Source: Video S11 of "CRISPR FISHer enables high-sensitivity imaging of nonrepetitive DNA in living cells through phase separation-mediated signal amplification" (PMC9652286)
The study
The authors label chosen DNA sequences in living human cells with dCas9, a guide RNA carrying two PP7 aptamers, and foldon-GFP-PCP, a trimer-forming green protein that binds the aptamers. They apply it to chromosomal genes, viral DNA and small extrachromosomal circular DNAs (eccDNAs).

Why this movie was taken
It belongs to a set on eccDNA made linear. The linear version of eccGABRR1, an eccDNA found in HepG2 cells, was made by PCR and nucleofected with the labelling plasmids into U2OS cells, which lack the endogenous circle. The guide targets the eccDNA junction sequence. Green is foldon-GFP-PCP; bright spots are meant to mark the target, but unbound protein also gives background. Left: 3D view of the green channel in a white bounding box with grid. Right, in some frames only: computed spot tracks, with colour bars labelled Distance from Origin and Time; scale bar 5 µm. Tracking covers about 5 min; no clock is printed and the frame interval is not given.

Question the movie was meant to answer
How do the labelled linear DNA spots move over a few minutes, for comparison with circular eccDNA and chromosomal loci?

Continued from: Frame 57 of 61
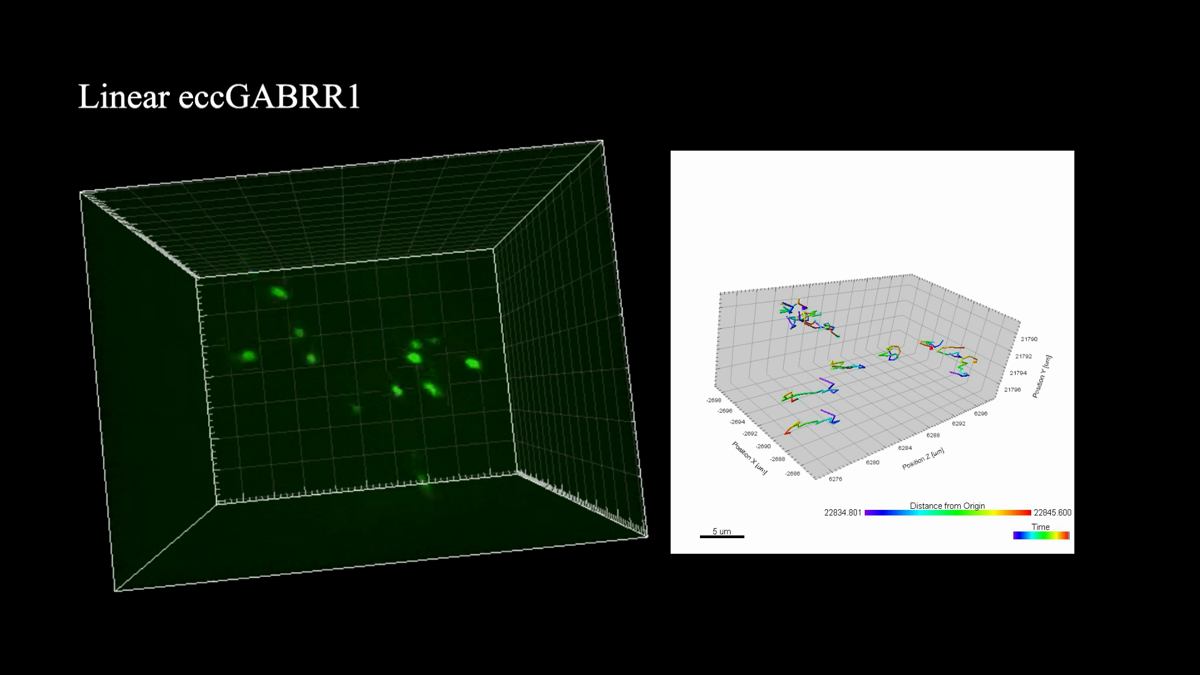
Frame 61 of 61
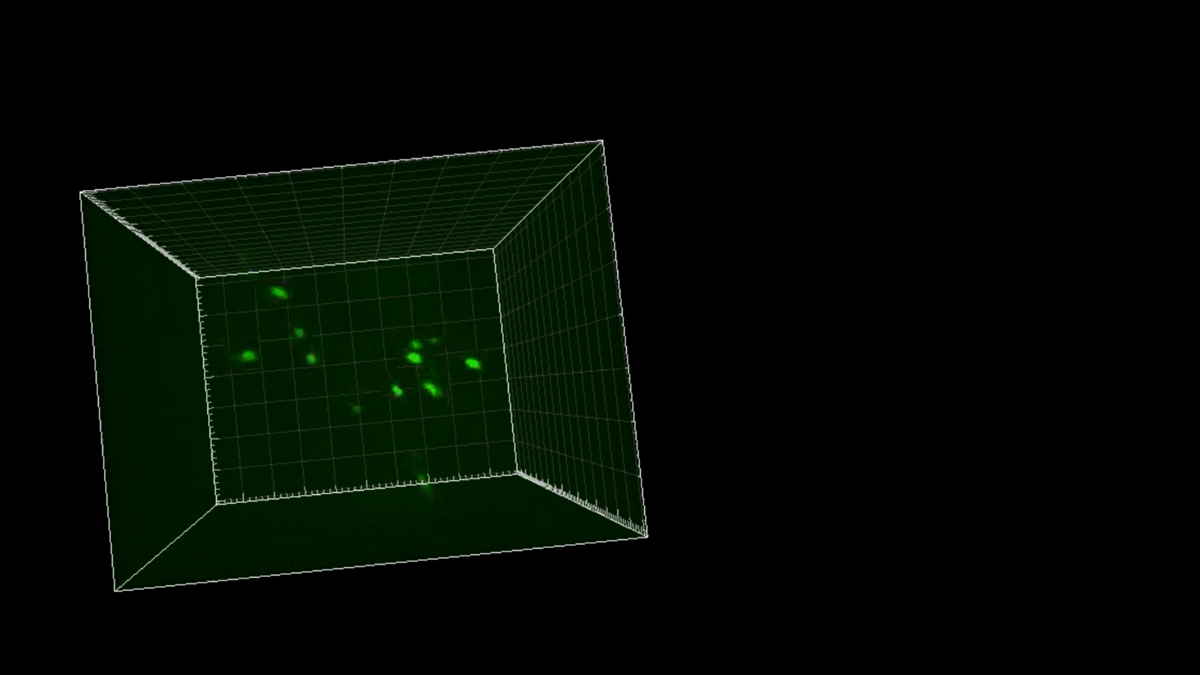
The labelled DNAs show no further movement: all twelve foci keep the same positions, spacings and relative brightness. Live loci normally keep jostling, so the recording has probably ended on a held image, rather than the DNA becoming immobile. The preceding slow step still showed small separate moves, so it was a real lull in the shared carry and not part of this hold.

Over the whole movie, the foci combine shared, reversing travel, probably from a rocking or deforming nucleus with some possible stage drift, with short local moves in which neighbours approach and separate. Most linear copies therefore seem to explore limited neighbourhoods, perhaps hindered by surrounding chromatin or by the bulky dCas9 and foldon-GFP-PCP assembly. No lasting merger appears and no focus vanishes, but every focus fades, most probably by bleaching, so end repair and partial degradation would go unseen. Whether linear DNA moves more freely than circles or chromosomal loci needs drift-corrected tracks from all three.

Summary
DCas9 and its guide bind the junction sequence, and foldon-GFP-PCP trimers assemble on the guide's aptamers, so delivered linear eccGABRR1 should appear as bright foci in U2OS cells. One focus may hold several copies. The movie shows about twenty image stacks, each held for about three frames; if they span the 5 min tracked, stacks are roughly 15 s apart.

Eleven foci are visible in frame 1 and twelve later, probably because two overlapped at first. Early on, all are carried the same way. From frame 9 to 18 the carry reverses and turns upward, the left group moving furthest. By frame 27 the two sides have drawn closer. Around frame 33 separate local moves dominate; shared travel then goes upward (to frame 42) and downward (to frame 57). The last frames are a held image.

The convergence slows around frame 30, and the left-to-right spread ends about a fifth smaller (frames 1, 61). A turning or deforming nucleus probably contributes, with possible stage drift. All twelve foci persist without a lasting merger, but all fade.

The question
The movie answers this partly. The linear DNA foci make short, often reversing moves relative to neighbours, on top of larger shared travel. The uppermost pair shows this: its gap nearly halves by frame 18, stays short to frame 36, and by frame 51 is slightly wider than at the start. Two foci below the central cluster instead spread apart, mostly by frame 9, and stay apart, so not all local movement reverses. The plotted paths reach several micrometres, but include shared travel, as two nearly parallel tracks suggest. The movie cannot say whether linear DNA is more mobile than circles or chromosomal loci: it shows neither, and lacks a nuclear reference and printed frame interval.

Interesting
1. The foci converge sideways by about a fifth while their top-to-bottom spread barely changes (frames 1, 27, 61). The nucleus may be turning in depth or narrowing. I am fairly sure of the change in this view, unsure of the cause. Test: label the nuclear envelope and chromatin, and measure distances in 3D.

2. Neighbours behave differently: the uppermost pair closes and reopens, while the pair below the cluster stays separated (frames 1, 9, 18, 51). Local chromatin or tethering may differ between copies. Confidence is low to moderate, because depth and focus identity matter. Test: compare pairwise 3D displacements with chromatin density, using circular DNA and a chromosomal locus as controls.

3. Every focus fades: from frame 9 to 57 each loses about a third to two thirds or more of its displayed signal, the weakest losing most. Bleaching with slow replacement of bound label is the simplest cause, and display limits exaggerate the loss in weak foci and hide it in bright ones. Label loss, end degradation or depth could add to it; confidence in the fade is high, in its cause low to moderate. Test: vary the light dose, calibrate raw intensity against copy number, and use end-protected DNA.

